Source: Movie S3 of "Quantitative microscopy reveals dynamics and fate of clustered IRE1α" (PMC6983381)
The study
The authors use quantitative live and fixed microscopy of human and mouse cells to study clusters of IRE1, an endoplasmic reticulum (ER) membrane stress sensor, during ER stress.

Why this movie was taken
To follow IRE1 molecules that were in chosen clusters at a known time. Human U-2 OS cells lacking endogenous IRE1α express IRE1 tagged at its C terminus with mEos4b, which switches irreversibly from green to red emission under near-UV light. Cells were given tunicamycin (5 µg/mL, an ER stressor) 2.5 h before imaging to induce clusters. One or several clusters in a selected cell were hit with a focused 405 nm laser pulse (1 s). Spinning-disk confocal, 37 °C. Left: merge (cyan, non-converted; red, converted). Centre: 561 nm channel, photoconverted. Right: 488 nm channel, not converted. The printed clock (hh:mm:ss) runs from -00:00:10 to 14:40:00; zero is presumably the photoconversion. Overnight frames are 5 min apart. No scale bar is visible in the frames supplied.

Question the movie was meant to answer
What happens over many hours to the IRE1 that was in the photoconverted clusters, and where are the converted and non-converted signals found over time?

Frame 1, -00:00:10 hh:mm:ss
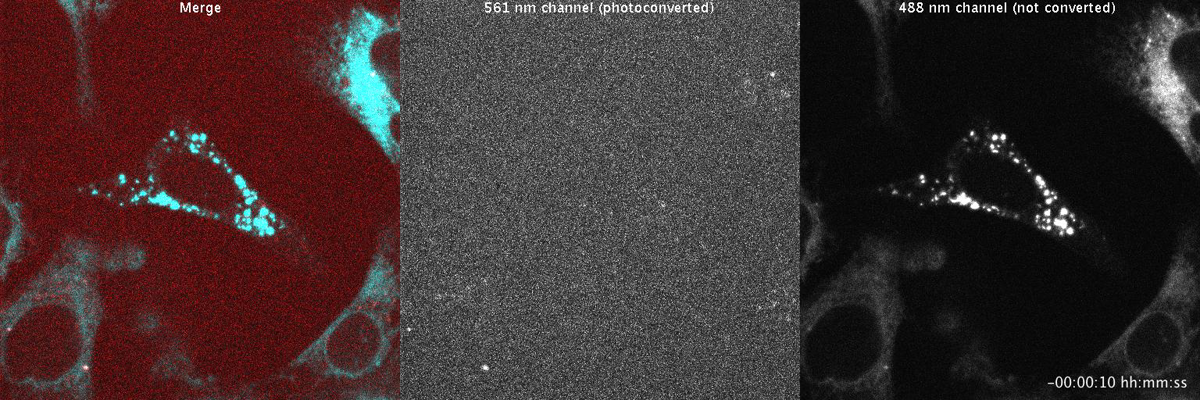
IRE1 is a single-pass ER membrane protein whose lumenal domain senses misfolded proteins and whose cytosolic kinase/RNase domains, here tagged with mEos4b, carry the response. Tunicamycin blocks N-linked glycosylation, so misfolded glycoproteins build up in the ER lumen. Known work shows that IRE1 then sheds BiP, oligomerizes, autophosphorylates and splices XBP1 mRNA, and that some of it gathers into microscopic clusters.

About 2.5 h into stress, the central cell has concentrated most of its visible IRE1 into dozens of clusters of varied size, packed in the ER around the dark nucleus and crowded at the tapering ends, with only faint diffuse signal between them. Neighbouring cells had the same drug, yet their IRE1 remains largely spread through the ER, outlining unlabelled nuclei. One of them is bright but has no comparable large clusters, so total IRE1 level alone probably does not decide who clusters.

The 561 nm channel is nearly all noise, and its few specks do not trace the clusters, so essentially no IRE1 is converted yet. Because conversion is irreversible, the coming pulse will tag one cohort of molecules. Its later location can distinguish IRE1 that stays put, exchanges with other clusters, returns to the ER network or is degraded.

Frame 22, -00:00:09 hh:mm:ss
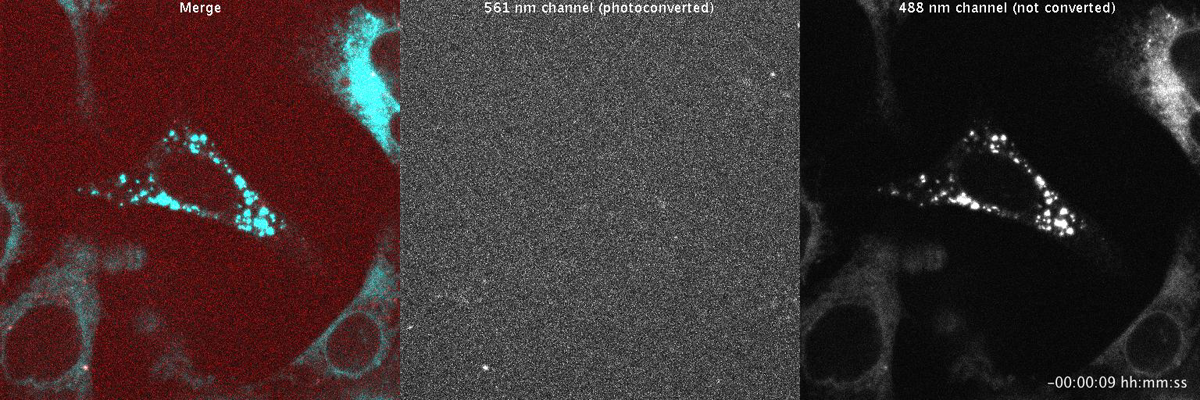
The IRE1 clusters did not visibly change over this second. The large assemblies beside the nucleus and the small ones out in the tapering end keep their places and outlines, and slight brightness differences among the faintest clusters are within noise. The clusters therefore persist as structures on this timescale, but that says nothing about whether individual IRE1 molecules are exchanging with the surrounding ER membrane, since all of them still carry the same unconverted label.

The 561 nm channel still shows no cluster pattern, so conversion has not begun. A few bright specks recur at the same places away from the clustered cell. They are probably autofluorescent material, and they should not be mistaken later for converted IRE1. Neighbouring cells keep their IRE1 spread through the ER.

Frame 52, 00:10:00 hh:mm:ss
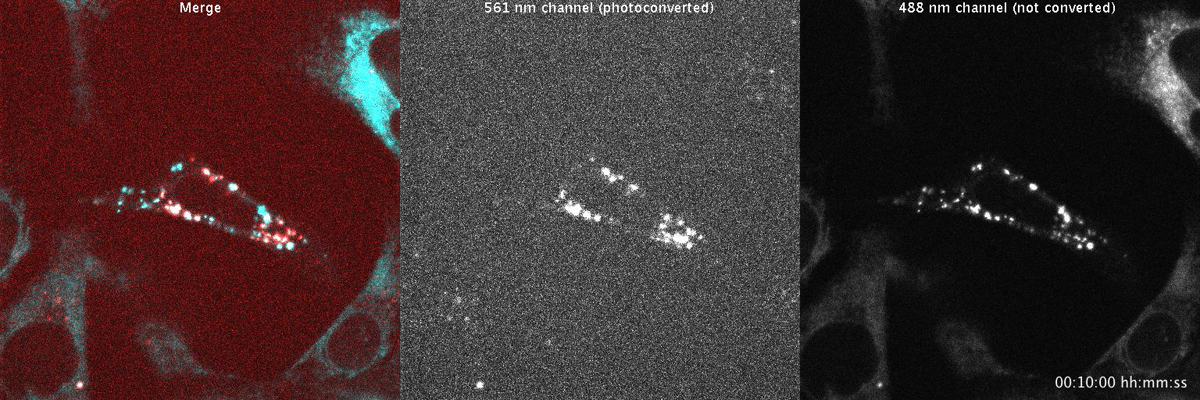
The cell now carries a tagged cohort of IRE1, and most of the converted signal we can detect is still in clusters ten minutes later. Conversion came in several pulses rather than the single one I anticipated: clusters at one tapering end switched by -00:00:04, then two more groups beside the nucleus by zero. The unconverted signal fell in the targeted clusters.

By ten minutes the cell and its nucleus look narrower, and the converted group above the nucleus has strung out along the nuclear edge. The clusters are therefore probably carried with the ER as the cell changes shape. Clusters in the opposite tapering end remain essentially unconverted, so no large transfer to them is visible. Known work describes a diffusionally constrained core, which would fit this retention.

Many converted clusters also contain unconverted IRE1. This could be incomplete conversion, new arrivals from the ER or cluster fusion. Converted molecules diluted into the ER could be lost in the noise, so slow exchange remains possible.

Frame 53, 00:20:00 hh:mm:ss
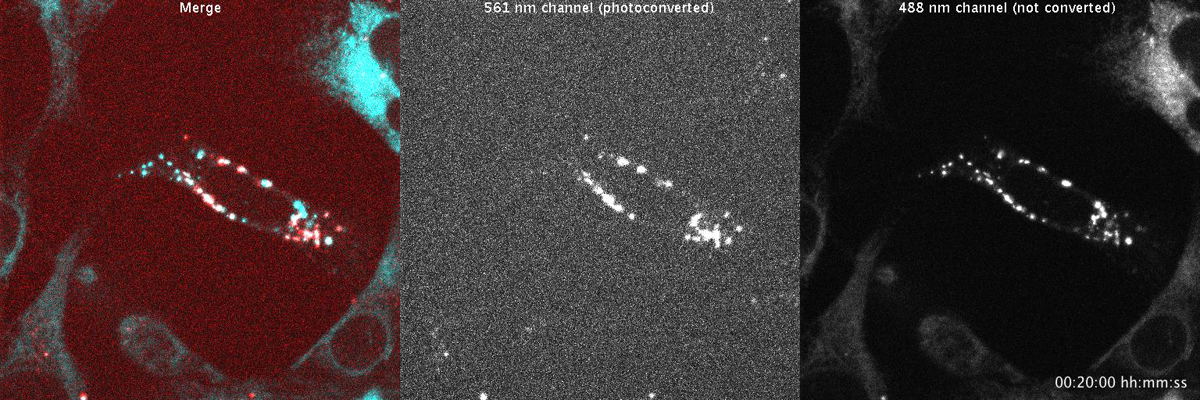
The clusters keep the IRE1 that was tagged in them for another ten minutes while the cell reshapes around them. The long axis of the nucleus has tilted and the clusters along both sides of it have moved with it, the converted groups staying in roughly the same order. This supports the idea that the ER carries the clusters passively. At the crowded end, clusters have changed neighbours more freely, and a few may have touched or fused, but ten-minute sampling cannot separate fusion from close packing.

That end also offers a useful test. A large, mostly unconverted cluster beside the nucleus lies against clusters rich in converted IRE1, yet remains mostly unconverted, so proximity has not equalized their contents. The opposite tapering end also remains essentially unconverted. Exchange between clusters is therefore probably slow or limited, though a small converted fraction would be hidden by noise. Neither signal shows clear cluster loss, so there is no sign yet of dissolution or degradation, and neighbouring cells still keep their IRE1 diffuse.

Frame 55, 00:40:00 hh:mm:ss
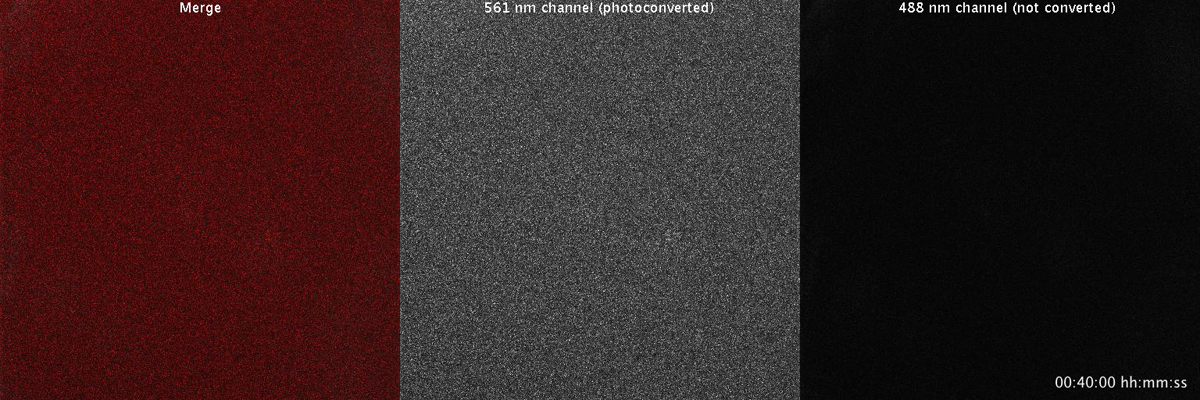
The system's state cannot be read at 40 minutes. IRE1 signal vanishes at once from the clusters and from the diffuse ER of every neighbouring cell, while camera noise remains, so this is almost certainly lost focus rather than dissolution or degradation.

At 30 minutes, the last readable point, the cell still held its IRE1 in clusters, and the converted cohort was still concentrated in them. The nucleus had tilted further and the clusters along both sides had turned with it, while those at the crowded end drew closer together. There the large, mostly unconverted cluster still abutted converted ones without visible mixing, again arguing for slow exchange.

One cluster on the upper nuclear edge, partly converted at 20 minutes, looked almost purely unconverted at 30, with faint converted signal beside it. Two touching clusters may have separated, with the converted one drifting out of focus; selective loss of converted IRE1 is possible but less likely.

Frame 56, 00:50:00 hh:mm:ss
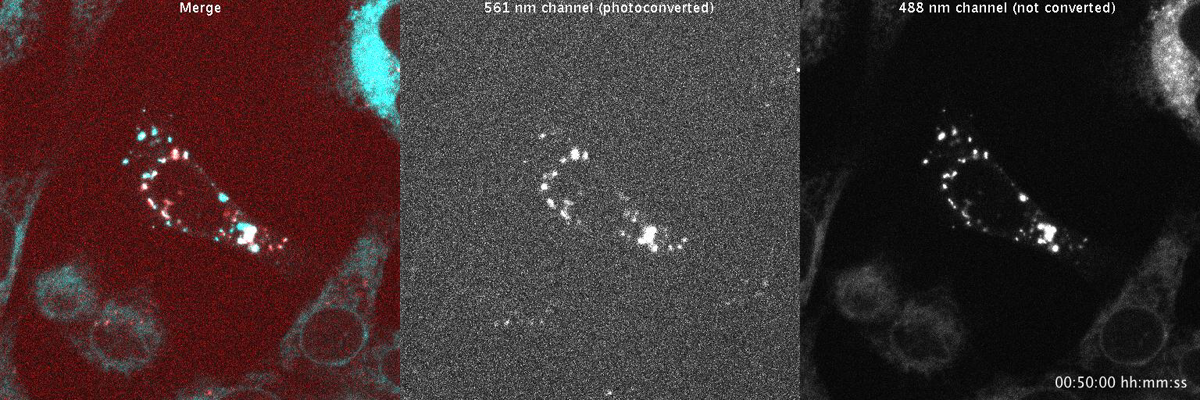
The cell still holds its IRE1 in clusters at 50 minutes, and every neighbour's diffuse ER signal has returned too, which confirms that the 40-minute blank was lost focus. Fifty minutes after conversion, the tagged cohort remains concentrated in clusters around the nucleus and at the crowded end.

At that end, the large clusters now form one compact mass, most of it carrying both forms of IRE1. A mostly unconverted lobe still abuts it, so at least part of the mass has not mixed. Tight packing or partial fusion could explain this, and display saturation hides finer differences in composition. Small clusters at the nearby tip remain rich in converted IRE1 with little unconverted signal, suggesting slow replacement from the ER. Clusters at the opposite tip still look mostly unconverted.

Unconverted IRE1 faintly traces the nuclear edge, so some probably remains unclustered in the nuclear envelope, which is continuous with the ER. A converted counterpart is not resolvable above noise.

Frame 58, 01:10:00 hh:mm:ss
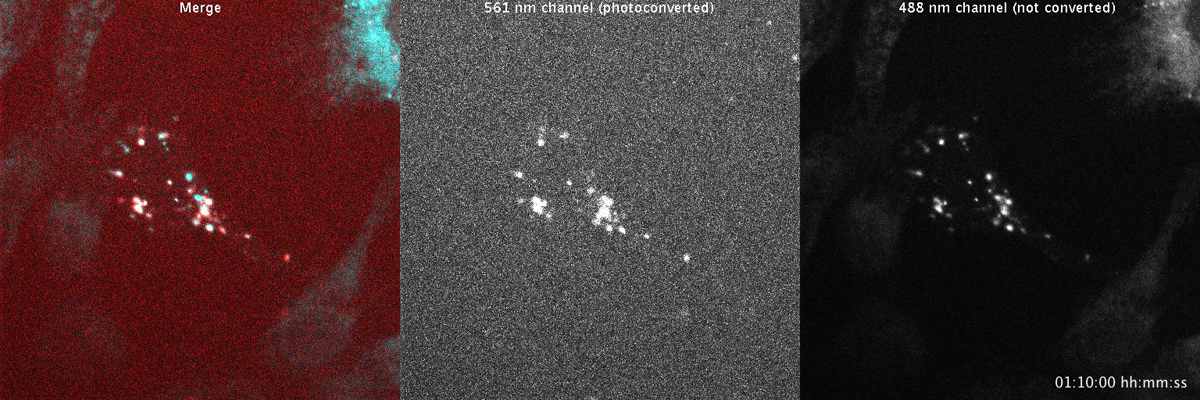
The cell still keeps its tagged IRE1 in clusters at 70 minutes, while cell shape keeps rearranging them. By 60 minutes the opposite tapering end had drawn in, bringing its mostly unconverted clusters against the nucleus beside converted ones. Small converted clusters spread outward along the crowded end, which appears to be extending, and by 70 minutes one lies well beyond the rest. On the lower side of the nucleus, converted clusters have gathered into a tight group.

The compact mass now resolves into several clusters, favouring close packing over complete fusion, although dimmer signal and less display saturation also help separate them. Two mostly unconverted clusters remain distinct there, again arguing for slow exchange.

Neighbouring cells blur and lose their sharp nuclear outlines at 70 minutes, so a focus shift probably explains much of the unconverted dimming and the missing nuclear edge. Neither is evidence of degradation. Mixed clusters near the shortened end could be relocated converted clusters rather than newly exchanged molecules.

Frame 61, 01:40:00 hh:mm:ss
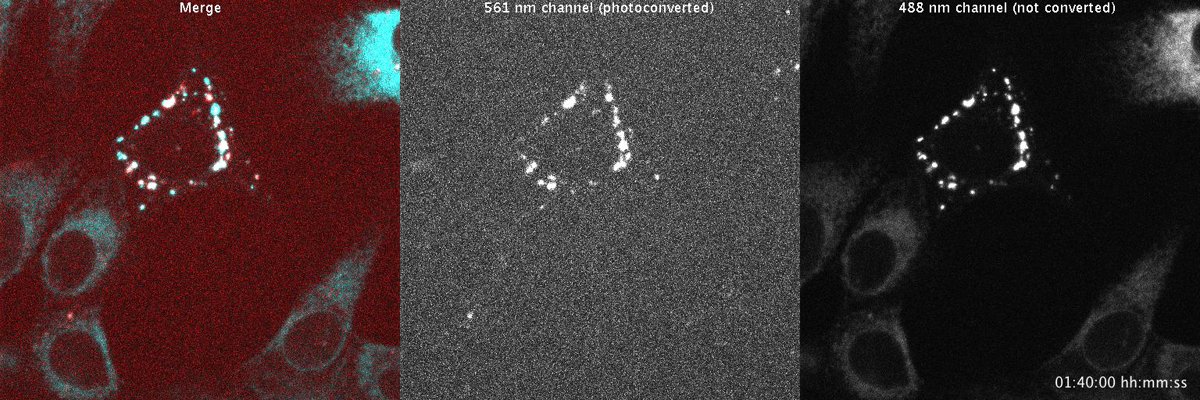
The cell has drawn its IRE1 clusters into a tight ring around the nucleus, and the tagged cohort is still in them 100 minutes after conversion. By 80 minutes the neighbours' sharp nuclear outlines and the cell's unconverted signal had recovered together, confirming that the earlier dimming was lost focus. The nuclear region then became more triangular. The outlying clusters of the crowded end thinned out, with the remaining ones lying nearer the nucleus, so the extension I suggested was not sustained; that end is probably retracting and bringing ER and clusters with it.

Along the adjacent nuclear edge, scattered clusters have condensed into a row of fewer, larger bodies, most carrying both forms of IRE1. Fusion is plausible, but crowding and display saturation could look the same, and newly made IRE1 may also be joining. Several clusters on the far side of the nucleus remain mostly unconverted, so the cohort has not equalized across the cell. Neighbours still keep their IRE1 largely diffuse.

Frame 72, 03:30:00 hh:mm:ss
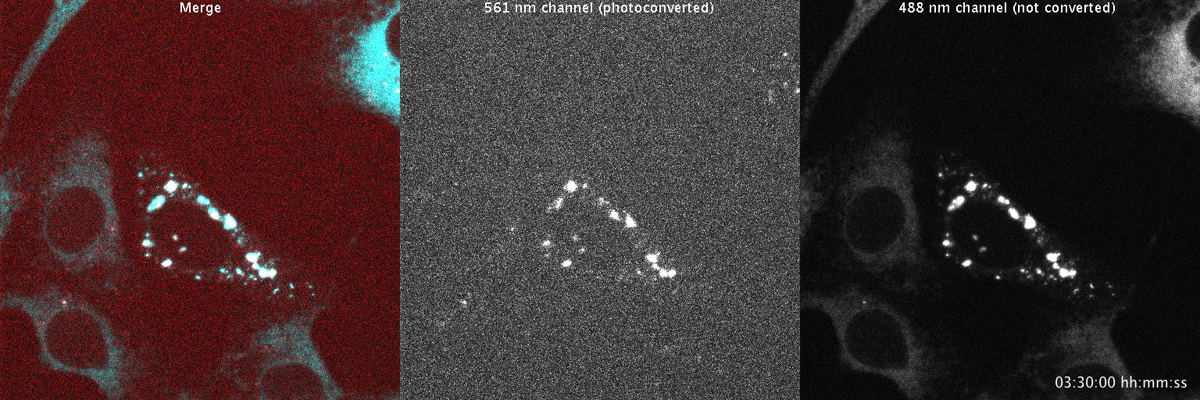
The cell keeps its tagged IRE1 clustered through three and a half hours, but the clusters are growing alike in composition. Among clusters bright enough to compare, the converted share of the signal ran from about a tenth to nearly nine tenths at conversion; by 03:30 it lies between about a fifth and a half, so clusters that looked almost purely converted or unconverted have both largely gone. Fusion, or slow exchange through the ER, could have mixed the cohorts, with new IRE1 perhaps joining too.

The triangular nuclear region lengthened, and by 03:30 clusters trailed out again at the end I described as retracting, so that retraction was temporary. The row of large clusters first closed up into a rod, then parted by 02:40 into two groups, so some of that apparent condensation was probably reversible packing. From 03:10, small clusters around both ends carry little visible converted IRE1. They may be newly assembled, although converted molecules in such small bodies could be lost in noise. A few mixed clusters overlie the nucleus, probably in ER above or below it or in envelope folds. Neighbours' IRE1 remains diffuse.

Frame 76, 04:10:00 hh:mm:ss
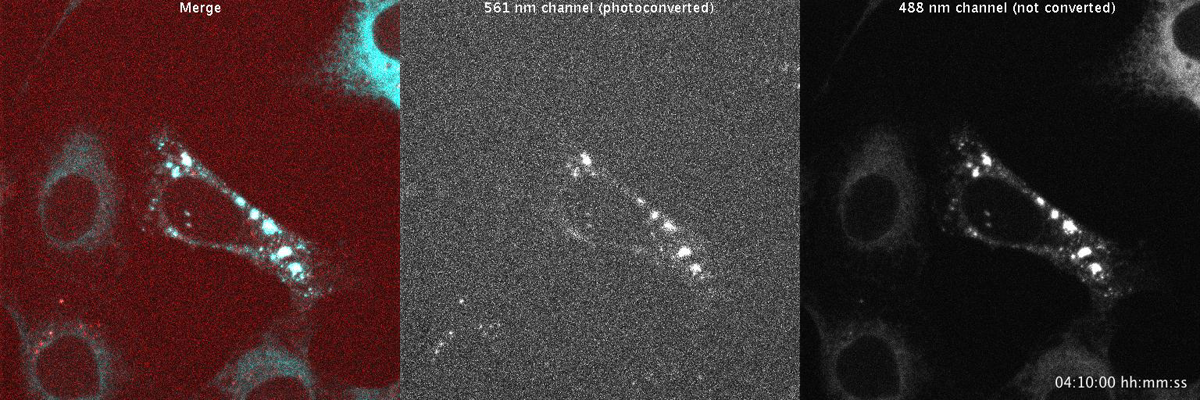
The cell is beginning to dissolve its clusters and return IRE1 to the ER, including the tagged cohort. From 03:40, clusters around the blunt end of the nucleus shrink and fade, and a continuous ER and nuclear-envelope signal emerges between them. By 04:10 unconverted IRE1 clearly outlines the nucleus, and converted IRE1 now traces the same edge above noise. Because conversion is irreversible, that outline most simply means molecules once held in clusters have spread through the membrane, rather than being degraded or replaced by new synthesis.

Loss is uneven: several large bodies toward the tapering end persist with both forms of IRE1, and small clusters still overlie the nucleus. Neighbours keep recognizable nuclear outlines, so lost focus is an unlikely cause, although the narrowing cell may bring more ER into the plane. Oligomers are probably coming apart as IRE1 signalling attenuates, but activity is not reported here. The small clusters I suggested were newly assembled may instead have been remnants of early dissolution.

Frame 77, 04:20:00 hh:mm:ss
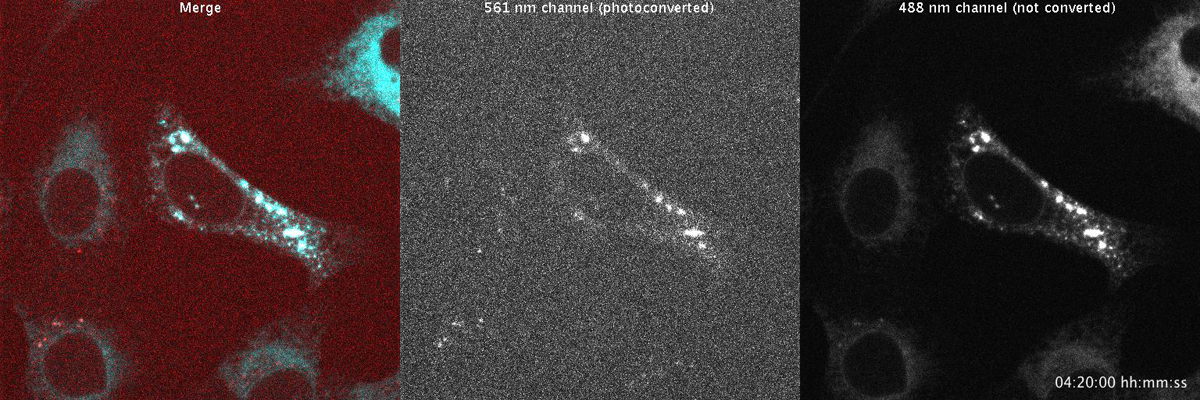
The cell continues to shift IRE1 from large clusters into the surrounding ER, and the change is now clearest in the tapering end. There the cytoplasm has broadened, and unconverted IRE1 fills it as a reticular haze dotted with many small clusters. The biggest body along the nuclear edge is gone, with two smaller ones near its place. It may have broken up or shed material, but packed clusters could also have separated, and ten-minute sampling cannot decide.

A thin unconverted line now closes the nuclear outline on the tapering side, as expected if freed IRE1 spreads through the continuous envelope, although a small focus change could also reveal it. Converted IRE1 shows a faint haze along the nuclear sides and into the tapering end, while its brightest signal stays in the large mixed bodies.

Dissolution is therefore partial: the cluster group at the blunt end remains bright, and the pair overlying the nucleus persists. Neighbours' IRE1 remains diffuse.

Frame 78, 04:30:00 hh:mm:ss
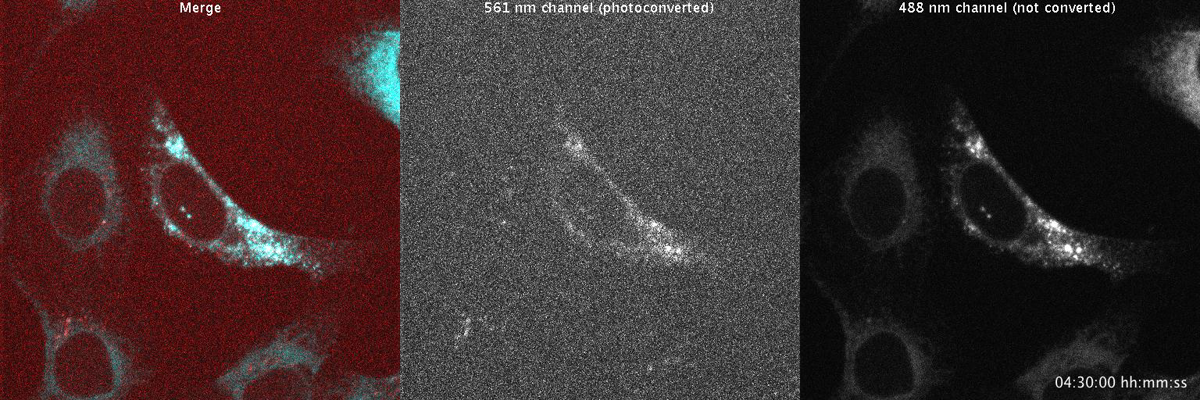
The cell is now dissolving its large IRE1 clusters quickly and returning both cohorts to the ER. Within ten minutes, the large bodies that lined the nuclear edge and filled the tapering end have given way to smaller, dimmer clusters in a much brighter ER haze. The blunt-end group, which had resisted until now, has faded too.

Converted IRE1 changes in parallel: its bright cluster peaks weaken, while it traces the nuclear edges and fills the ER at both ends more clearly than before. This strengthens the case for release of tagged molecules over wholesale degradation. Neighbours keep sharp nuclear outlines, so lost focus does not explain it.

After hours of stability, such rapid loss suggests cooperative disassembly, perhaps as IRE1 is dephosphorylated, though activity is not measured here. The pair overlying the nucleus persists almost unchanged, so those clusters may sit in a distinct membrane environment. Both ends of the cell are also lengthening, which spreads the ER but would not by itself break up clusters.

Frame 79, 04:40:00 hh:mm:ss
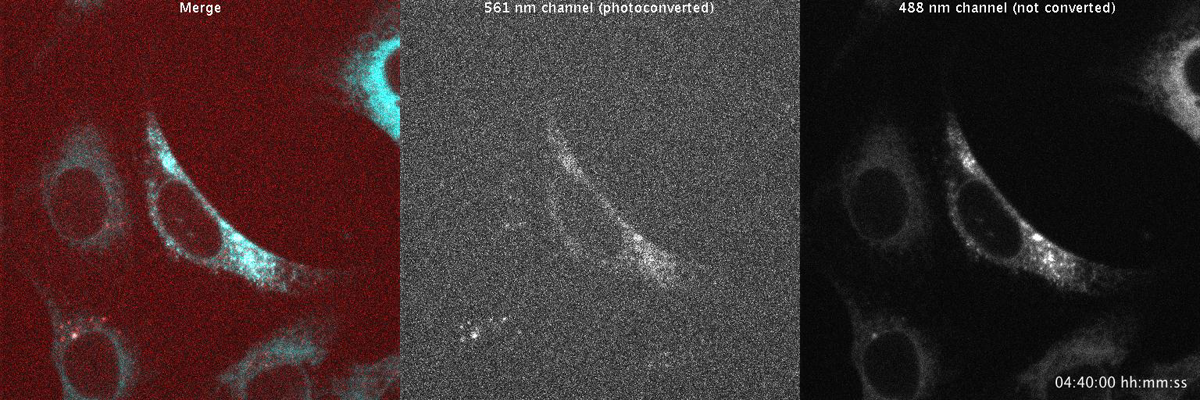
The cell has now taken apart most of its remaining large IRE1 clusters, and both cohorts lie mainly in the ER. In the broad tapering end, the big bodies of ten minutes ago have given way to fine puncta in a reticular haze, with one large body left against the nuclear edge. Converted IRE1 follows the same course: it is a haze through that end, along the nuclear sides and in the opposite end, and its brightest peak coincides with the surviving body, with weaker peaks where unconverted IRE1 is also dense. That parallel again favours release over selective degradation of the tagged molecules, although its dimness in the noise rules out a strict accounting.

The pair overlying the nucleus has faded to faint streaks, which weakens my idea that those clusters sit in a protected membrane environment; they probably dissolved late or left the focal plane.

Neighbours' nuclear outlines stay sharp and their IRE1 diffuse. Brighter converted-channel specks beside one neighbour's nucleus are probably autofluorescent material, not transferred IRE1.

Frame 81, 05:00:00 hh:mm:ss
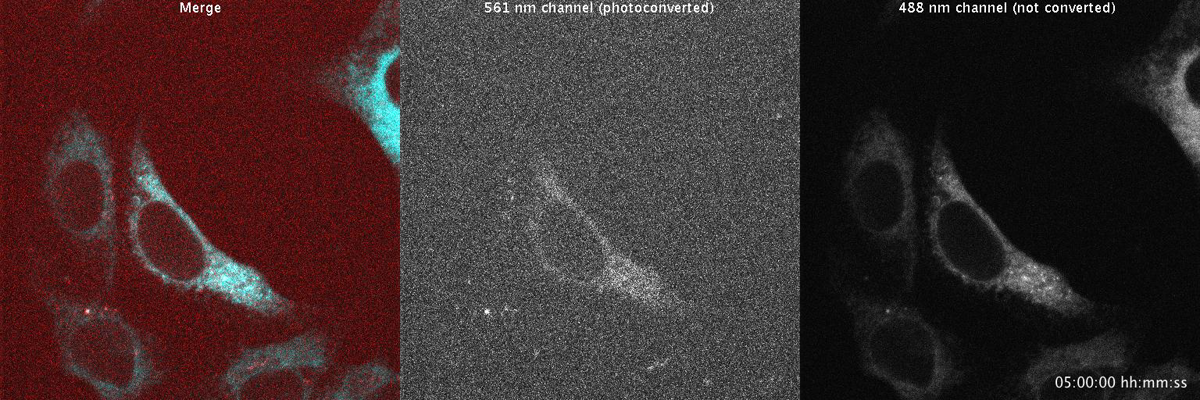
The cell has now all but finished dissolving its IRE1 clusters, and both cohorts share the same ER and nuclear-envelope membrane. The last large body against the nuclear edge is gone by 04:50, along with the streaks over the nucleus. By 05:00 only fine puncta remain in the reticular haze, and unconverted IRE1 draws a continuous nuclear rim. Cluster loss was therefore steepest before 04:50, with slower smoothing since.

Converted IRE1 no longer has a clear peak. It forms a dim haze at both ends and around the nucleus, matching the unconverted pattern. Freed molecules have probably mixed by diffusion through the continuous ER, so the tagged clusters leave no separate, long-lived pool visible here. Summed over the cell, converted signal is close to its level before dissolution began. That argues against wholesale degradation, although display saturation understated the earlier clusters, so a partial loss could be hidden.

The cell now resembles its neighbours, which formed no large clusters in view, about 7.5 h into tunicamycin. In other work IRE1 signalling attenuates and its oligomers fall apart under prolonged stress (PMC9217129), which would fit, but misfolding and activity are not reported here. The fine puncta could be residual small assemblies or simply dense ER.

